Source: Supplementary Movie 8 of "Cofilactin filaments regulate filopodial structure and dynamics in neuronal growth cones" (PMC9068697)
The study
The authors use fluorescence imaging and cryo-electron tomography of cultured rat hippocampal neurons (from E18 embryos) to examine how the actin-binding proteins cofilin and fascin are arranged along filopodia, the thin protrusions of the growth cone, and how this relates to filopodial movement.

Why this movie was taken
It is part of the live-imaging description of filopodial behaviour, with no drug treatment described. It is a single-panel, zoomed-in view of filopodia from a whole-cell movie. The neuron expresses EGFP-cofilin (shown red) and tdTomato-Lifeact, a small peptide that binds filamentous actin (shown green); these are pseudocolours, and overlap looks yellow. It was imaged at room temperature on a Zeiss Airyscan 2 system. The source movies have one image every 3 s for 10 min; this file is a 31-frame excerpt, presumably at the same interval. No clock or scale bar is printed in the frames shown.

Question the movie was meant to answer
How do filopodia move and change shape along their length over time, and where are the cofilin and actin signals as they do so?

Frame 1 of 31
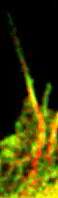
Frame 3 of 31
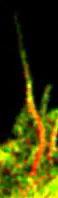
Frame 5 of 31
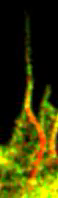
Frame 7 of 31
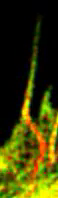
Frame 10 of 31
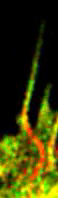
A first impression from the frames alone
A bend travels down the root faster than the elbow and sharpens into a kink. Seen: the deep curve moves rearward much farther than the elbow and tightens, while the stretch between elbow and kink straightens. The root therefore does not slide back as a fixed shape. Inference: this may be buckling of a softened, cofilin-rich stretch under actin flow, or a bend dragged by myosin or lateral links. It could also be the projection of a three-dimensional coil: filopodial bundles are known from other work to rotate and buckle helically, and a rotating coil would look like a travelling bend.

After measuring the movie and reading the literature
A filopodium's old bend moves inward with actin
In one filopodium of a neuron's growth cone, a bend that formed during an earlier sideways swing moved inward at about the speed of the surrounding actin, while a newer bend near the cell edge moved more slowly.

What is untested comes first. Nobody has marked actin in this filopodium, imaged it in depth or blocked myosin, and the full pattern was measured in one filopodium (1 of 1, no independent repeat). Cause is therefore inference.

The observation holds. In Movie 8 the filopodium has an elbow near the veil edge and a deeper bend in its cofilin-rich root. Over frames 1 to 16 the deep bend moves about 37 px and the elbow about 23 px; along the contour they move at 2.70+-0.16 and 1.53+-0.08 px per frame. The root does not slide as a rigid shape. The bend's turn rises from about 35 to 60 degrees by frame 11. After about frame 12 it meets a neighbouring bundle, so the latest kink is partly a crossing.

The whole-cell movie supplies what the zoom hides. Movie 8 is Movie 6 from frame 109, rotated about 51 degrees. In the preceding 30 s the shaft swings left and the deep bend appears; the elbow becomes clear as the shaft swings right. The Fig. 6e legend attributes the wave to left-to-right tip movement; that swing cannot have created the deep bend, though it may still have affected it.

Does the bend move with actin? Texture between elbow and bend travels at 2.4-2.9 px per frame, like the bend, and veil flow is 2.0-2.5, slowing to about 1.6 deeper. This approximately meets the first reader's refuting condition, so buckling or a rotating coil is not needed for the travel. Several measurements are less kind. Texture at the bend is noisier and slower (pooled 1.8-2.4), the deepest veil is slower than the bend, the neighbouring bundle reads 0-1.7, and the bend's poorly fitted early speed exceeds every measured flow. Slippage of actin through the elbow is suggested just behind it, but Lifeact there partly matches the elbow's own speed.

Elsewhere, 1 of 2 filopodia has a kink near flow speed: Movie 7, 1.9 px per frame beside flow of 2.0-2.5. Movie 9's bend is at first static beside near-zero flow, but later moves without matching flow, which counts against a general rule.

The paper already reports, names and plots the wave. I found no speeds or flow comparison in what I read. Lateral drift of inclined bundles by flow (PMC7296148) and helical buckling (PMC8960877) are known. What remains is a modest refinement for one filopodium: the wave looks largely like flow carrying an older bend.

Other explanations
1. Wave passed mechanically down a flexible base by the moving tip (paper's caption), about 20%. For: elbow forms with the rightward swing; the root later realigns; near-bend texture is somewhat slower than the bend. Against: the deep bend is present before the rightward swing. The paper's broader statement, that lateral tip movement is followed by a wave, also covers the leftward swing, so this rival is narrowed, not excluded.
2. Buckling of a soft cofilin-rich stretch under flow, about 12% as cause of travel; more likely as a contributor to sharpening. For: veil flow falls from about 2.4 to 1.6 with depth. Against: the elbow-bend contour lengthens by about 16 px. No stiffness measurement.
3. Projection of a rotating coil, about 5%. For: coiling is reported elsewhere (PMC8960877). Against: steady sharpness, bend speed close to in-plane texture. A single plane cannot exclude it.
4. Myosin pull or lateral link, about 3%. For: contact with a neighbour from about frame 12. Against: most sharpening precedes visible contact. Myosin not tested.
5. Drift, focus or crop artefact, below 1%.

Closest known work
Nearest: PMC9068697 (opened), the source. Same: the wave down the cofilin-rich base in this very movie. Left as new: the bend predates the rightward swing, its speed is close to local actin texture and veil flow, and it outruns the elbow (1 filopodium).
PMC7296148 (passages opened): lateral drift of fibroblast actin bundles equals retrograde flow x tan(angle), citing Oldenbourg 2000 (not opened). Same: flow carrying an inclined bundle changes its apparent position. Differs: no travelling bend, no cofilin.
PMC8960877 (passages opened): twisting, coiling and helical buckling of filopodial actin. Same: bends in actin shafts. Differs: twist-driven.
PMC3281045 (title and abstract opening only): retrograde flow and turnover in growth cones.
Myosin-driven kinks in Aplysia are cited by the source (its ref. 20); not opened.

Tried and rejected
Template search at zero or coarse rotation failed to find the region; a finer rotated search succeeded. Curvature extrema were unstable and replaced by breakpoint fits. Two-breakpoint fits jump after Movie 8 frame 18 and were not used; Movie 6 frames 96-98 do not lock onto the new bend, and frames 99-102 fit poorly. The threshold tip tracker was too noisy. Texture on the shaft distal to the elbow could not be measured reliably (r 0.1-0.4). Movie 7's upper bulge track jumped and was not used.

